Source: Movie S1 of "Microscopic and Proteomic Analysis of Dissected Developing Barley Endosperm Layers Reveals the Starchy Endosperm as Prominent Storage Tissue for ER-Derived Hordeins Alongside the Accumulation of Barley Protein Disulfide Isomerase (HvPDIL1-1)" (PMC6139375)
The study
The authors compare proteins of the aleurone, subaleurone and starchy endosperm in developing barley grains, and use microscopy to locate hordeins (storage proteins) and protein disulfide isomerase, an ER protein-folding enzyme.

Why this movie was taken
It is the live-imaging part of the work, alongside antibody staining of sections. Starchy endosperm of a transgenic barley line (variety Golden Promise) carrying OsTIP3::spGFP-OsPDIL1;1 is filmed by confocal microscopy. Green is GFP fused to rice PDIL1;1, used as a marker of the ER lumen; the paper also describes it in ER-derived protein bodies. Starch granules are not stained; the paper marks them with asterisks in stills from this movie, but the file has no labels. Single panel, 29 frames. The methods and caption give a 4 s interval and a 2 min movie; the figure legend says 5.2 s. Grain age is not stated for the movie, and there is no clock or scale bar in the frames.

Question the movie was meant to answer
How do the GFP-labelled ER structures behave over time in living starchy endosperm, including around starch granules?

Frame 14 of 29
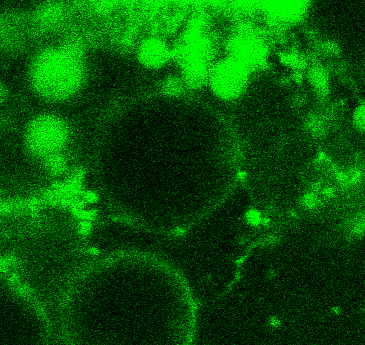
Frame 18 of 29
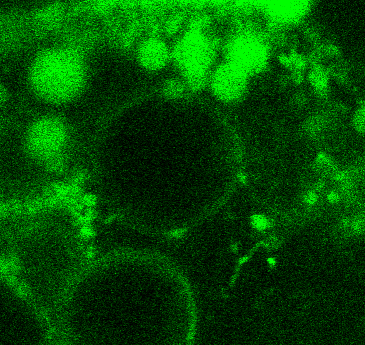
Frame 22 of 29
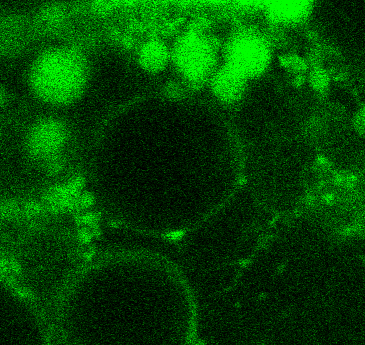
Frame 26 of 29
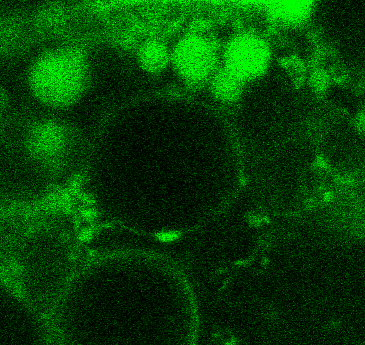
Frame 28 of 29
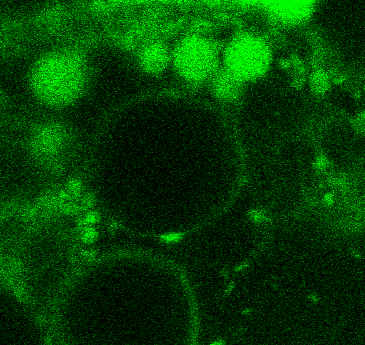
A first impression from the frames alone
A lens-shaped ER-lumen patch sharpens and brightens against field-wide dimming, then slides along the amyloplast edge and partly returns. Seen: a weak rim spot becomes compact, lens-shaped and among the brightest small structures, while most ER signal falls. It slides toward the left junction over about frames 23-26 and part of the way back by frames 27-28, always flattened on the margin. Inference: it could be a mobile ER-amyloplast contact or flattened cisterna, or ER pooled in the narrowing gap. Entry into focus could explain the brightening, but less easily the sideways reversal, unless the patch is tilted in depth. This is the clearest local departure from the bleaching trend.

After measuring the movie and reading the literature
Bright ER patch on starch granule, probably refocusing
In one living barley grain cell, a spot of green-labelled ER on one starch granule's edge brightens and shifts under a micrometre sideways and partly back; because the focus appears to drift, the brightening is probably, but not provably, an existing patch coming into view.

In developing barley starchy endosperm, ER surrounds starch-filled plastids and makes storage-protein bodies. The first reader saw an ER-lumen spot at the bottom of the central granule brighten against a dimming field, then shift left and partly back. This concerns one patch, on one granule, in one movie.

Whether the spot gains protein or comes into focus cannot be settled here: that needs a z-stack. Calling it a plastid contact needs an envelope marker. Neither exists.

The event itself is in the pixels. Local flux rises 2.3-fold from frame 11 to 26 after removing a gain step, and about 3.2-fold relative to the field. Of 102 compact spots, only 8 detections brighten, and this patch ranks first. Its centre moves from x = 173.0 at frame 24 to 166.9 at frame 26 and back to 171.1 at frame 28, with 0.4 px error: about 0.6 um out and 0.4 um back, by my scale estimate. A one-frame excursion at frame 16 shows it wobbles at other times.

Two things were missed. Brightness jumps across the field between frames 11 and 12, about 1.2-fold. And the focus appears to drift: the granule's edge moves out 13-17 px in 7 of 14 sectors, including those beside the patch, its bottom rim sharpens, and four of six protein bodies shrink while two grow. A faint spot was already present at nearly the same angle. The likeliest account, at about 60%, is an existing thickening coming into focus.

Several measurements cut against this. The edge barely moves in 5 sectors, the neighbouring granule follows clearly in only 2 of 8, the lower-right rim does not sharpen, another rim spot fades, and the reversal does not track the focus proxies, though that test is weak.

The source paper shows what appears to be this very patch, arrowheaded in Figure 9D, and describes ER fusing with the matrix around starch. Small bodies do pass 22-38 px from it in frames 15-20. I see none touch or merge, but docking between frames is possible, so fusion is neither shown nor excluded. Figures S1, S9 and 10 add no time course.

The nearest outside paper opened, PMC10726010, proposes transient plastid-ER contacts in Arabidopsis. What is left as new is a small, once-seen slide and the focus caveat. Fast z-stacks with an envelope marker would decide.

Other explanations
1. Real gain of lumenal GFP by inflow or pooling, about 22%. For: largest rise of 102 spots, 3.2x relative to field. Against: concurrent edge and protein-body changes, faint precursor.
2. Delivery or fusion of small ER bodies, near the authors' reading, about 13%. For: the authors arrowhead the patch; small bodies do pass near it, at 37, 38, 22 and 33 px (about 2-4 um) in frames 15, 17, 19 and 20, with rim-side spots at 22 px in f25 and 32 px in f26. Against: none is seen touching or merging in the frames; but at 4-5 s per frame docking could be missed, so this does not exclude it.
3. Gain step alone, under 3%: about 1.2x at frame 12 only.
4. Noise or stage shift, under 3%: 0.4 px error, drift below 1 px.
For the slide alone: genuine sub-micrometre ER movement about 55%, curved patch crossing the plane about 35%, local wobble about 10%. Local registration beside the patch was too erratic to decide.

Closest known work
PMC6139375 (source; passages read, figures above viewed) is nearest: same patch, arrowheaded as a fusion event. Left as new: its time course, the small slide and partial return, and the focus and gain caveats.
PMC10726010 (opened, passages): transient plastid-ER contacts proposed to explain joint plastid and ER behaviour in live Arabidopsis. Same: ER touching plastids over time. Differs: seedling plastids and a contact marker, not an ER-lumen lens on an endosperm amyloplast.
PMC6403327 (opened, passages): barley amyloplast stroma GFP and protrusions; no ER marker in the passages read.
PMC7002727 (opened, passages): ER-Tracker and signal at the starch periphery in barley; no sliding patch in the passages read.
PMC4071841 (abstract only): live imaging of barley protein storage vacuoles. PMC4033215 (abstract only): persistent and moving ER cisternae, the general class of behaviour.

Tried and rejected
Withdrawn: my earlier statement that no body approaches the patch; checking frames 12-27 and detecting spots in every frame found small bodies 22-38 px away in frames 15-20. The spot detector also picks up rim texture of both granules, so its raw counts are not counts of bodies. The earlier single-pixel ratio of 4.77 mixes displacement with brightening and is replaced by the 102-spot comparison. Automatic circle fit by rim brightness failed; replaced by sector profiles and an inner-edge fit whose single frames still jitter by several px. Sectors at 280 and 300 deg were contaminated by protein bodies. Small-box registration near the patch was unreliable. Early flux included rim haze; replaced by local-annulus flux. Noise, saturation, lateral drift and gain step were rejected as full explanations.

